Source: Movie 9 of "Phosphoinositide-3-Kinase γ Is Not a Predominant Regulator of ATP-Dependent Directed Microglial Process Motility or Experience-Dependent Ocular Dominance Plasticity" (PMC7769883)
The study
The authors film microglia, the resident immune cells of the brain, in mouse cortex and test what the P2Y12 receptor and the lipid kinase PI3Kγ do in the movement of their processes in response to ATP or focal laser injury.

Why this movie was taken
It illustrates how the authors measure directed movement. Microglia carry EGFP (Cx3cr1-EGFP mice; shown in grey) and are imaged by two-photon microscopy in the cortex of an anaesthetised living mouse through a cranial window. The caption does not state any further genotype or treatment. A laser point scan makes the injury, which has an autofluorescent core (bright round feature at the centre). Each image is a maximum projection of 10 µm of depth. Overlaid arrows are a subset of optic-flow velocity vectors between consecutive time points, for microglial pixels within 75 µm of the injury centre: longer means faster, green means net towards the centre, red net away. No vectors exist for the first time point. Single panel, one frame per 2 min, printed clock 00:00 to 62:00 (min:s). Scale bar 20 µm.

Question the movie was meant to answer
After a focal injury, how do microglial processes move relative to the injury site, and how does this vary with time and distance?

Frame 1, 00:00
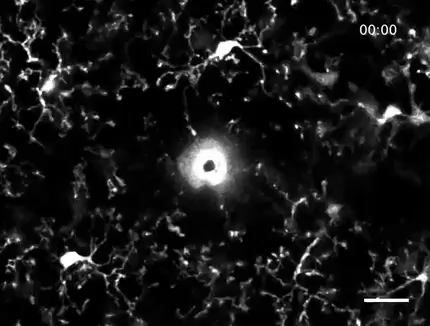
Microglia tile this patch of cortex, each holding its own territory with a small soma and finely branched processes that, in healthy brain, continually extend and retract to survey the tissue. The EGFP-filled cells here still look ramified: several somata sit roughly 50 to 100 µm from the wound, with slender branches in all directions and no obvious bias toward the wound.

The laser has just destroyed a spot of tissue, whose autofluorescent core is about 15 µm across within a fainter halo. In other work, damaged cells release ATP, which, with its breakdown product ADP, forms a gradient; microglia sense ADP and ATP through the Gi-coupled receptor P2Y12 and steer their processes up it, while the soma usually stays put. Converging processes are thought to wall off the lesion. The experiment asks how the direction and speed of that movement depend on time and distance, and the wider study asks whether PI3Kγ contributes.

At this moment the response has barely begun, if at all. The tissue around the core holds few processes, but one thin process from the direction of the nearest soma already ends in a swollen tip at the halo's edge. That tip is probably an early responder, though a single frame cannot show whether it is advancing or was already there.

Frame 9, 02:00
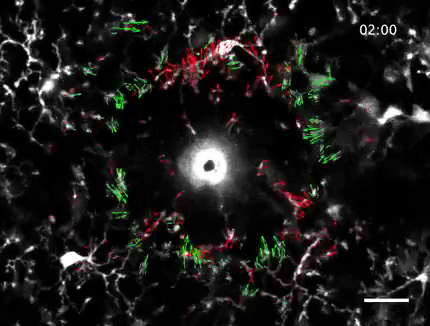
The microglia have not yet organised a directed response. Two minutes after the first image, process movement is still mixed: patches moving toward the wound, mostly 40 to 50 µm out, alternate with patches moving away, and the few processes within about 25 µm show mainly short outward vectors. No processes have gathered around the core. Ongoing surveillance, with branches extending and retracting independently, would give this kind of mixture. The ATP/ADP gradient may still be spreading, or P2Y12 signalling may not yet have reorganised actin enough to bias growth.

The nearest cell carries outward vectors across both its arbor and its soma, yet the soma stays in place. Because several cells also change in brightness, a slight tissue or focal shift probably contributes, so this is weak evidence for active withdrawal from the wound.

The swollen tip at the halo's edge has not clearly advanced, which weakens my earlier suggestion that it was an early responder.

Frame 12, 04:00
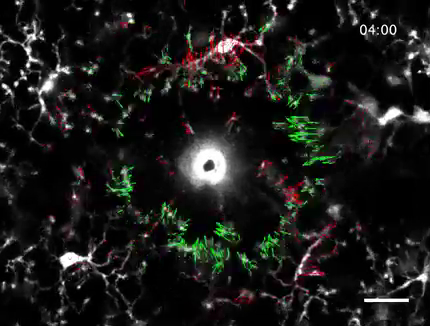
The microglia have begun a directed response. Between 2 and 4 minutes, processes about 30 to 50 µm from the wound switch from mixed to mostly inward movement. The change is clearest on the side opposite the nearest soma, where patches that moved outward now move inward, and the long vectors to one side of the wound show some of the fastest advance. Cells on several sides turn at about the same time, which fits an ATP/ADP gradient reaching them and P2Y12 signalling biasing where actin extends the tips, though the movie does not show either directly.

The response is not uniform. The few processes within about 25 µm do not join it. The swollen tip at the halo's edge loses more than half its EGFP signal and its end draws back by about 2 µm, while its neighbours carry short outward vectors; they may be dying back, leaking EGFP, or too close to the source to read a gradient. Farther out, the nearest cell's soma and main branch also carry outward vectors without clear displacement, so tips, not cell bodies, are leading. The space around the core is still empty.

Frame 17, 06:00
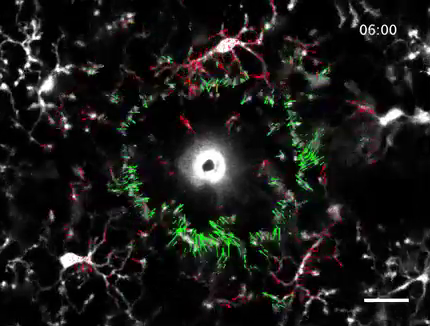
The microglia now respond as a group: processes from several cells form a nearly continuous inward-moving front about 30 to 45 µm from the wound. Patches that lagged have joined, including one beside the wound that moved outward at 04:00 and the wound-facing tips of the nearest cell. Such alignment on all sides, across separate territories, supports a diffusible cue from the lesion, probably ATP/ADP read by P2Y12. The front has moved in only slightly, most visibly opposite the nearest soma, and the zone inside it remains nearly empty.

Behind the front, somata stay in place, and the nearest cell's main branches and those of two more distant cells carry mostly outward vectors. The advance is therefore confined to the tips; those outward vectors could reflect local retraction, ongoing surveillance or slight tissue drift. The swollen tip has now gone from the halo's edge, leaving only a stub about 20 µm from the wound centre, and its neighbour does not advance while the processes behind them do. The closest process has therefore been lost rather than recruited, probably by withdrawal or degeneration.

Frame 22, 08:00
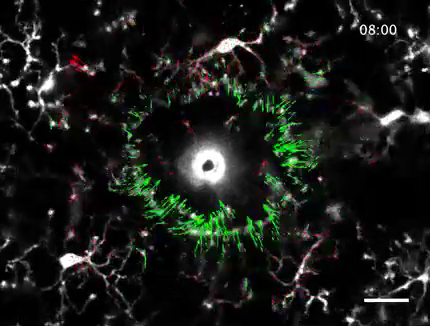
The microglial response has gained speed and order: between 6 and 8 minutes, process tips all around the wound advance inward together. The front moves in by several micrometres, to roughly 25 to 35 µm from the wound centre on the side opposite the nearest soma and on its flanks. Inward vectors lengthen there, while the nearest cell's wound-facing tips and the side beside it move less. That unevenness may reflect how many processes each territory had within reach. Acceleration on most sides suggests tips are now polarised by the cue, probably through P2Y12-driven actin growth, though neither is visible here.

Somata stay in place, and the outward vectors that covered the nearest cell's soma have disappeared. Those earlier vectors were therefore mostly a slight tissue or focal shift, not retraction. Farther out, movement remains weak and mixed, so the response is still concentrated at the front. Inside the front, the stub of the lost tip dims further and another short process about 25 µm out fades from view, so the zone the front is entering has been nearly cleared of its original processes.

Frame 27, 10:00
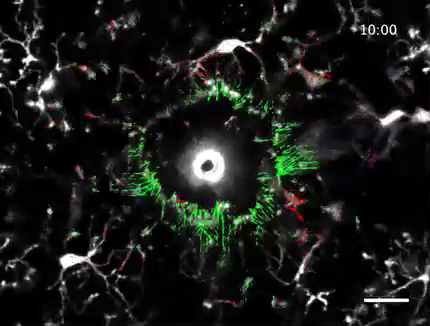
The microglial processes keep converging, and the front closes further as a near-complete ring. Opposite the nearest soma, its leading tips are now about 20 µm from the wound centre and its trailing edge has followed them in; on the flanks it lies about 25 to 30 µm out. Long inward vectors persist on these sides, so directed growth is sustained, probably by continued ATP/ADP signalling through P2Y12.

The nearest cell, which lagged, now joins more fully: bright, swollen tips line its wound-facing edge with inward vectors, while its upper branches still carry some outward ones and its soma stays put. Its delay therefore looks like a later start rather than an inability to respond.

Just behind the front on one flank, about 40 µm out, a patch now carries strong outward vectors. That may be a side branch retracting as others advance, or optic flow misreading a process that changed brightness. The one short process still clearly visible inside the ring, about 21 µm out, has hardly moved, still consistent with damage.

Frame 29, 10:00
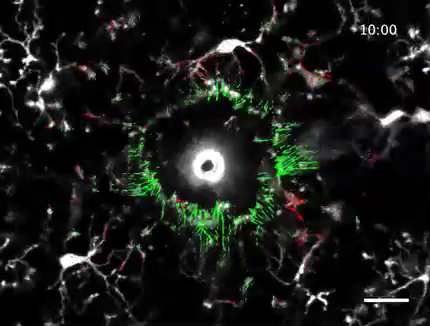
The microglia show no new behaviour here, because the clock still reads 10:00 and this is the same recorded time point shown again. The unchanged processes and velocity vectors therefore say nothing about whether the convergence has paused or slowed.

The state of the response is as described before: process tips form an inward-moving ring, closest to the wound opposite the nearest soma, at about 20 µm, and farthest out on that soma's own side, at about 30 µm. Whether the tips keep their speed as they near the core, and whether the outward-moving patch behind the front is a real retraction, can only be judged from the next time point.

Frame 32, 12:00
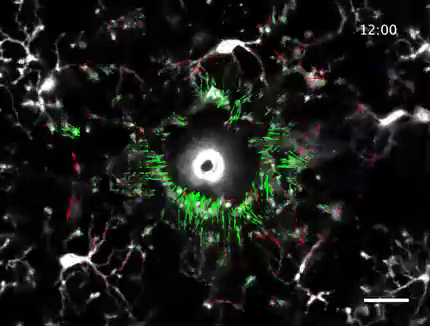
The microglial processes keep closing on the wound, with the flanks now catching up. On the flank that lay about 25 to 30 µm out, tips carry dense inward vectors and reach about 18 µm from the wound centre. Opposite the nearest soma, swollen tips have crowded into a thick band with its leading edge about 15 µm out, near the halo. Continued extension is probably still steered by ATP/ADP through P2Y12.

The nearest cell's wound-facing tips have bunched into a bright cluster but remain about 30 µm out, so its sector still lags. Beside that cluster, inward-moving processes now reach the short process that had stood still about 21 µm out, the neighbour of the lost swollen tip. Inward vectors there may belong to the newcomers rather than to a recovery of that process, which itself has not moved.

The outward-moving patch behind the front has lost its vectors and is dimmer, so any retraction was brief. Around 60 µm out, inward and outward patches coexist, and somata stay put, so coordinated advance is still concentrated near the wound.

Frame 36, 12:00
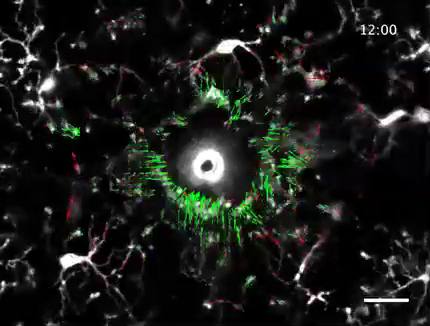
The microglia show no new behaviour here: the clock still reads 12:00, and the processes and their vectors are unchanged because this is the same recorded time point. It cannot show whether the tips are slowing as they near the core.

The convergence remains uneven. Tips are about 15 µm from the wound centre opposite the nearest soma and about 18 µm out on one flank, but still about 24 µm out on the other, so my statement that both flanks were catching up was too broad. The nearest cell's cluster is farthest, at about 30 µm. Inward vectors are nonetheless present in all these sectors, so the lagging tips are probably responding to the same cue, with a later start or a longer path. The next time point will test whether they close the gap.

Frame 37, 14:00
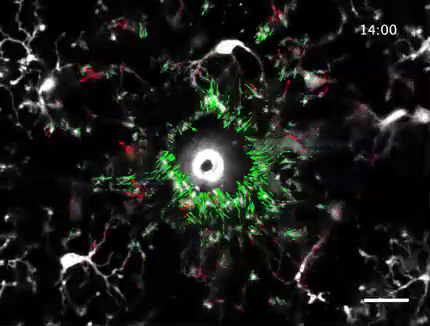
The microglial processes keep advancing on all sides together, so the ring shrinks without yet becoming more even. On the faster flank the foremost tips come in from about 18 to 13 µm from the wound centre. On the slower flank, tips advance about 5 µm, to roughly 19 µm, with dense inward vectors, and the nearest cell's bright cluster moves in by about 4 µm while the sparse tips beside it also turn inward. The lagging sectors thus match the leaders' pace but keep their distance behind them, which supports a later start rather than an inability to respond.

Opposite that soma, the foremost swollen tips reach about 11 µm out, at the halo. The vectors behind them are generally shorter and less parallel than at 12:00, and a small patch carries outward ones. These processes are probably slowing as they crowd at the lesion border, where contact or a flatter ATP/ADP gradient could weaken P2Y12-driven steering, though one interval cannot establish this.

About 30 to 50 µm out on the faster flank, inward and outward patches coexist, so some recruitment continues behind the ring but is less coordinated there. Somata stay in place.

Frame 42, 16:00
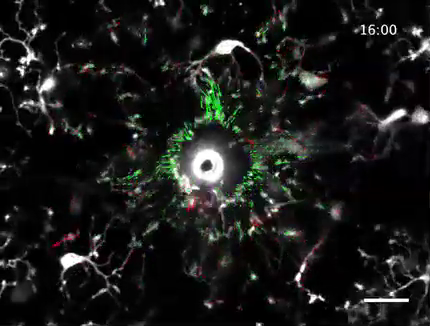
The microglial response is now out of step around the wound: the nearest cell's processes surge just as those elsewhere arrive or stall. The nearest cell's wound-facing cluster stretches into a column of long, parallel inward vectors, and its leading edge moves from about 24 to 18 µm from the wound centre, about 3 µm/min. Its soma stays put, so the cell is extending processes, and this again supports a late start under a cue that persists, probably ATP/ADP acting through P2Y12.

Opposite that soma, the dense inward vectors have largely gone, leaving a small outward patch about 19 µm out. Bright tips remain packed at the halo, with thin processes trailing behind them, so most have probably arrived rather than withdrawn. This strengthens the case for slowing on arrival, though dimming in part of this sector could also mean local retraction or tips leaving the imaged depth.

On the faster flank, bright tips have packed into a band about 12 to 14 µm out, with shorter inward vectors. On the slower flank inward vectors also shorten, and its edge barely advances beyond 19 µm.

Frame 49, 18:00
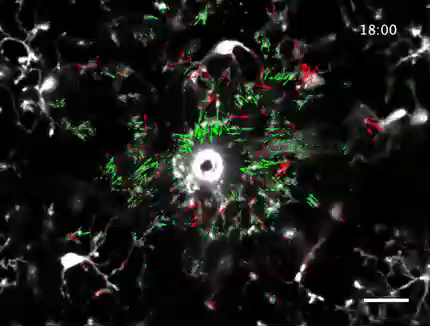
The nearest cell's processes finish most of their catch-up, so the ring of microglial tips is now tighter on nearly every side. Their leading edge moves from about 18 to 14 µm from the wound centre, and inward vectors concentrate at this edge. The column behind it has thinned to a few strands with mixed or outward vectors, while the soma stays put. The cell has probably shifted its process material to the tips, with limited retraction behind them.

On the faster flank, bright tips still sit about 12 to 14 µm out, now almost without vectors, while other processes 25 to 40 µm out are still moving inward. This strengthens the case for arrest on arrival, with continued recruitment behind, probably through persistent P2Y12 signalling. The slower flank sends a few long inward vectors to about 15 µm, but outward patches lie behind them. Horizontal streaking there suggests tissue motion, so its speeds and the outward patches are less certain.

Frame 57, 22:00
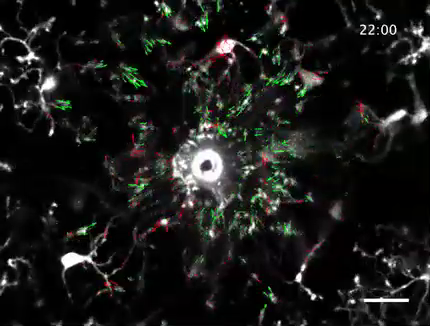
The microglial response is moving from convergence to containment near the wound, while recruitment continues farther out. The nearest cell's tips close to about 13 µm from the wound centre and most then lose their inward vectors, joining the packed tips on the faster flank, which hold their position. This strengthens arrest on arrival, probably because contact or a flattened ATP/ADP gradient weakens P2Y12-driven extension.

The slower flank surges inward by 20:00, then moves much less by 22:00. Its tips now resolve at about 17 µm, so my 15 µm estimate probably reflected arrow ends or tissue motion.

Behind the ring, inward patches appear at about 20 to 30 µm opposite the nearest soma and at roughly 50 to 70 µm in several territories, suggesting the cue still recruits distant processes. Outward patches persist on the faster flank. One branch that advanced by 20:00 now ends in a bright, swollen tip that keeps its position at 22:00, so its outward vectors probably reflect swelling rather than retraction. The nearest soma carries outward vectors without relocating, probably a brightness or focal change.

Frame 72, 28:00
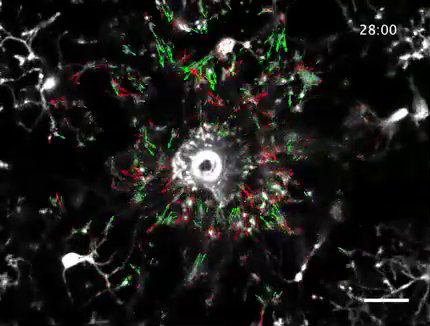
The microglia now largely hold their ring while directed movement continues farther out, so the response has become zoned by distance. On the faster flank and the nearest cell's side, packed tips stay about 12 to 15 µm from the wound centre with few vectors, supporting stable arrest at the lesion border. The slower flank remains sparser, near 17 µm.

Processes opposite the nearest soma and toward the slower flank, about 25 to 40 µm out, surge inward by 26:00, but by 28:00 inward and outward vectors intermingle. This probably marks a weakening ATP/ADP gradient or crowding, with local retraction. Meanwhile long inward vectors strengthen around 40 to 65 µm out near the nearest cell, whose column toward the wound has dimmed and whose curved side branch has largely gone from view. Its soma stays put, so it is probably remodelling its arbor, unless those branches left the imaged depth.

The branch with the swollen tip stalls in place through 26:00, its swelling shrinking as it gains inward vectors, so the swelling may be a pause in extension.

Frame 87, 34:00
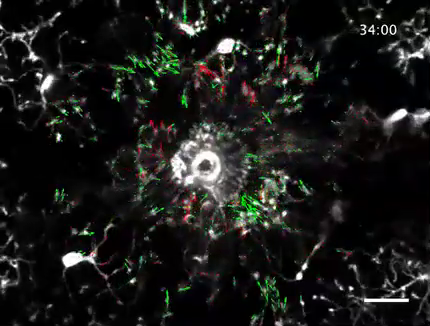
The microglia hold their ring at the lesion, while the processes behind it advance in local bursts rather than as one front. On the faster flank and the nearest cell's side, packed tips stay about 12 to 15 µm from the wound centre with few vectors.

Processes opposite the nearest soma and on the slower flank surge inward again at 30:00, then become mixed by 32:00. By 34:00 inward movement is concentrated in one cluster about 26 µm out. This renewed surge weakens my suggestion that the mixed vectors at 28:00 marked a weakening ATP/ADP gradient; crowding and intermittent extension now seem likelier.

About 35 to 45 µm out, the nearest cell's branches turn mostly outward by 32:00 and partly remain so, perhaps retracting, though streaking nearby suggests some tissue motion. Beside that cell, about 45 to 60 µm out, a patch moves strongly inward at 34:00, so distant processes probably still sense a cue. Somata stay put.

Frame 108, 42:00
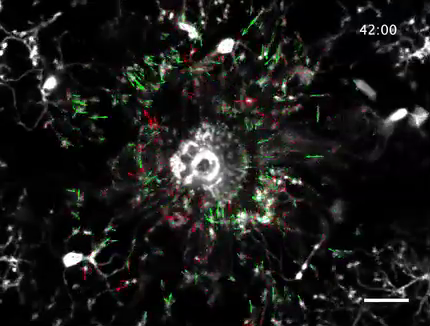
The microglia keep the lesion border stable, while processes behind it alternate between advance and retreat, now with little net progress. Packed tips on the faster flank hold at about 12 to 15 µm from the wound centre. Their bright material now outlines rounded dark spaces, probably because bulbous endings are spreading around cells or debris.

Inward movement surges in many sectors at 38:00, then becomes patchy and mixed by 42:00. Toward the slower flank and opposite the nearest soma, tips accumulate into a brighter band about 25 to 35 µm out rather than reaching the halo, which favours crowding. About 50 µm out near the nearest cell, inward bursts recur, so some cue, probably ATP/ADP, may persist. That cell's branches reverse direction several times, which weakens my earlier suggestion of retraction.

An elongated EGFP-positive body appears about 80 µm out at 42:00. It could be a monocyte passing through a vessel, since Cx3cr1-EGFP also labels these, or a cell entering the imaged depth.

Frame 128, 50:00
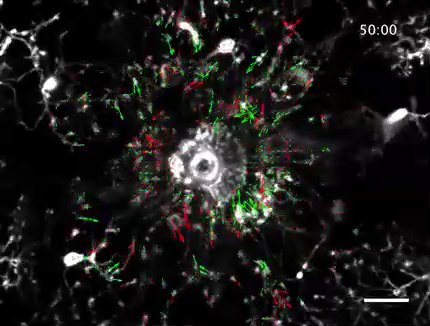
The microglia have moved from convergence to local remodelling, with the lesion border held. On the faster flank, packed tips stay about 12 to 15 µm from the wound centre. Their bright material condenses into compact clumps, yet it still encloses the rounded dark spaces, so these are lasting structures, perhaps cells or debris being wrapped. Opposite the nearest soma, about 29 µm out, EGFP-positive material keeps a small ring around a dark centre, roughly 5 µm across, which may be a phagocytic cup, though the movie does not show what lies inside.

The band between the slower flank and the side opposite the nearest soma reverses in part at 44:00, then strengthens inward by 50:00, and its wound-facing edge gains about 2 µm, to about 24 µm out. A cluster about 30 µm out toward the nearest cell flips outward at 48:00 and inward at 50:00, which suggests extension and retraction nearly balance there, perhaps because the ATP/ADP gradient is weak.

The elongated EGFP-positive body moves away from the wound, about 16 µm in two minutes, and leaves the field by 48:00. That is far faster than these stationary microglial somata, which favours a monocyte, probably crawling along a vessel wall.

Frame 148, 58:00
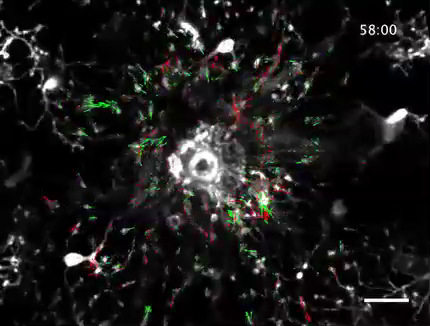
The microglia hold the border on the faster flank, while on the slower flank their second band finally edges inward and begins to bridge the gap to the lesion. On the faster flank, packed tips keep their place about 12 to 15 µm from the wound centre with almost no vectors. The band between the slower flank and the side opposite the nearest soma surges inward at 54:00, partly reverses at 56:00 and is mixed by 58:00. Even so, its wound-facing edge has advanced from about 24 to 22 µm, its rear edge has followed, and bright strands now reach the lesion border near 18 µm. That net gain argues against a complete stall by crowding.

The cluster about 30 µm out toward the nearest cell moves inward at 52:00, outward at 54:00, inward at 56:00 and outward at 58:00. These sectors reverse out of step, so local process dynamics probably contribute, although small tissue shifts may exaggerate the reversals.

About 50 to 60 µm out, inward vectors outweigh outward ones in every interval here, which suggests that some attraction, probably by ATP/ADP, persists. About 100 µm out, a distant cell's branches keep a loop already outlined at 52:00, so it belongs to a fairly stable part of that arbor.

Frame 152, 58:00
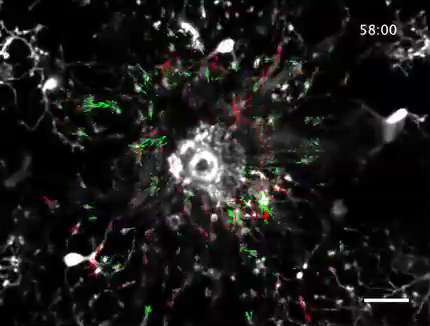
The microglia show no new behaviour here: the clock still reads 58:00, and the unchanged processes and vectors belong to the same recorded time point. It cannot show whether the local reversals are dying down.

The state remains zoned by distance. Packed tips border the lesion at about 12 to 15 µm on the faster flank, the cluster about 30 µm out toward the nearest cell carries outward vectors, and the band between the slower flank and the side opposite that soma is mixed. The near-absence of vectors at the border is not by itself proof of arrest, since only a subset is drawn and optic flow could miss movement within such dense, bright material. The stronger evidence is that the tips have kept their place over earlier time points, although their material rearranged into clumps, so stable contact with the lesion probably coexists with local remodelling.

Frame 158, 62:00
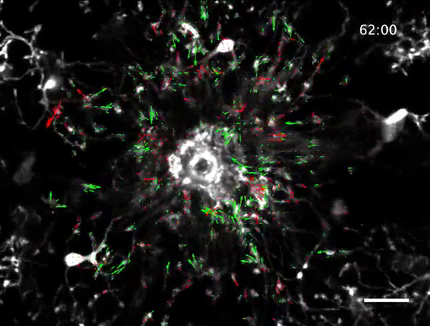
The microglia end the recording with the lesion border held and weakly directed movement continuing behind it. On the faster flank, packed tips remain about 12 to 15 µm from the wound centre, with few vectors, and the rounded dark spaces they enclose are still there. The cluster about 30 µm out toward the nearest cell turns inward at 60:00 and is mixed again by 62:00. In the band toward the slower flank, one strand moves strongly outward at 60:00; by 62:00 inward vectors lie along the band's wound-facing edge, with outward ones just behind. The band makes no clear further gain, but keeps the ground it won and still bridges to the border near 18 µm.

Farther out, about 45 to 60 µm, patches opposite the nearest soma and beside another cell stay inward for both intervals, so a residual cue, probably ATP/ADP acting through P2Y12, may persist after an hour.

The distant cell's loop persists. By 62:00 fine strands appear in several territories together, so a slight focal shift is likely, which makes the last vectors less certain.

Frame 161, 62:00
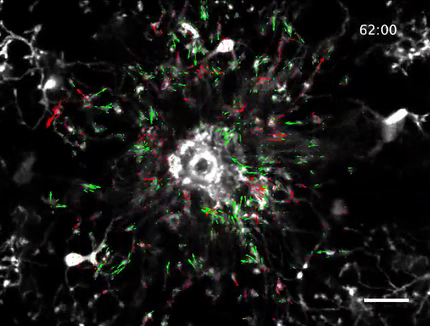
The microglia show no new behaviour here: the clock still reads 62:00, and the unchanged processes and vectors belong to the same recorded time point. It cannot show whether the remaining movement is dying down.

Over the recording, the processes turned from mixed movement to a shared inward advance within about 4 to 8 minutes, first 30 to 50 µm out. They packed 12 to 14 µm from the wound centre on the faster flank by about 16 minutes, while a second band on the slower flank reached the border only in the last ten minutes or so. From 22:00 on, inward movement still outweighed outward at 40 to 60 µm but not at 30 to 40 µm. Tracked somata stayed put, so the cells responded by extending processes rather than migrating.

A diffusible cue fits this near-synchronous turn from several territories, and in other work ATP/ADP acting through P2Y12 fills that role (PMC7798195). This movie shows neither the cue nor the receptor. The study also presents this recording as its control, so on its own it cannot test whether P2Y12 or PI3Kγ contributes.

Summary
Microglia survey the cortex with motile processes and respond to damage by redirecting them. At 00:00 their EGFP-filled branches showed no obvious wound bias, and movement was still mixed at 02:00. By 04:00 processes 30 to 50 µm out had turned inward, and by 06:00 to 08:00 several territories advanced together, while the few processes already beside the lesion faded or withdrew. The front closed at roughly 2 to 2.7 µm/min, close to the 1.2 to 2.6 µm/min reported elsewhere (PMC6513965), with sectors out of step: the side opposite the nearest soma led, while the nearest cell surged at 16:00 to 18:00. By about 16:00 tips had packed 12 to 14 µm from the centre on the faster flank. Faint material, perhaps fine endings or debris, slowly filled the dark gap on the slower flank, faster after 54:00. Farther out, extension and retraction alternated until 62:00. Tracked somata stayed put. In other work, ATP/ADP sensed by P2Y12 guides such growth (PMC7798195); here neither cue, receptor nor protection was visible.

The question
Processes move toward the injury, but this depends on time and distance. Movement is mixed at 02:00 and turns inward at 30 to 50 µm by 04:00. From 08:00 to 14:00 about 80% of drawn movement is inward, and over 90% within 40 µm, while beyond 50 µm it is mostly outward, partly from tissue shift. The inward zone then shifts closer as tips arrive (16:00 to 18:00). From 22:00 the pattern is zoned: the border shows few vectors, 30 to 40 µm is balanced, and 50 to 60 µm is net inward in every interval. So directed movement persists longest far from the wound. Vectors are a drawn subset limited to 75 µm, and tissue motion, focal shifts and dense signal affect them. The study shows this recording as its control. In its companion in vivo movie, the P2Y12-deficient example had still not closed the ring at 62:00, whereas the PI3Kγ-deficient one had by about 28:00; one example of each is only suggestive.

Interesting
1. Between 16:00 and 42:00 the nearest cell lost most visible main branches and its soma became compact. It may have redeployed process material toward the wound, leaving territory less surveyed. Low to moderate confidence, because branches may have left the imaged depth and fine processes also faded in the study's uninjured control movie. Test: sparse membrane labelling, deeper stacks and hours of follow-up.

2. A second band of tips stood about 25 to 38 µm out until about 46:00, mainly between the slower flank and the side opposite the nearest soma, while repeatedly reversing. It then gained about 3 to 4 µm and bridged to the border by 58:00. Crowding or a weakened gradient could explain the delay; the late advance is fairly certain, its cause is not. Test: image an ATP sensor alongside microglia, then apply ATP locally to see whether stalled tips advance.

3. Rounded dark spaces enclosed by bright processes lasted from about 34:00 to the end, and an EGFP-positive ring about 5 µm wide stayed about 29 µm out from 42:00. Both may be phagocytic wrapping. Low to moderate confidence. Test: label dying cells and debris.

4. An elongated EGFP-positive body, about 80 µm out at 42:00, moved some 16 µm in two minutes and left by 48:00. It may be a crawling monocyte, attracted or merely passing. Low to moderate confidence. Test: vessel dye, Ccr2-RFP mice and uninjured controls.

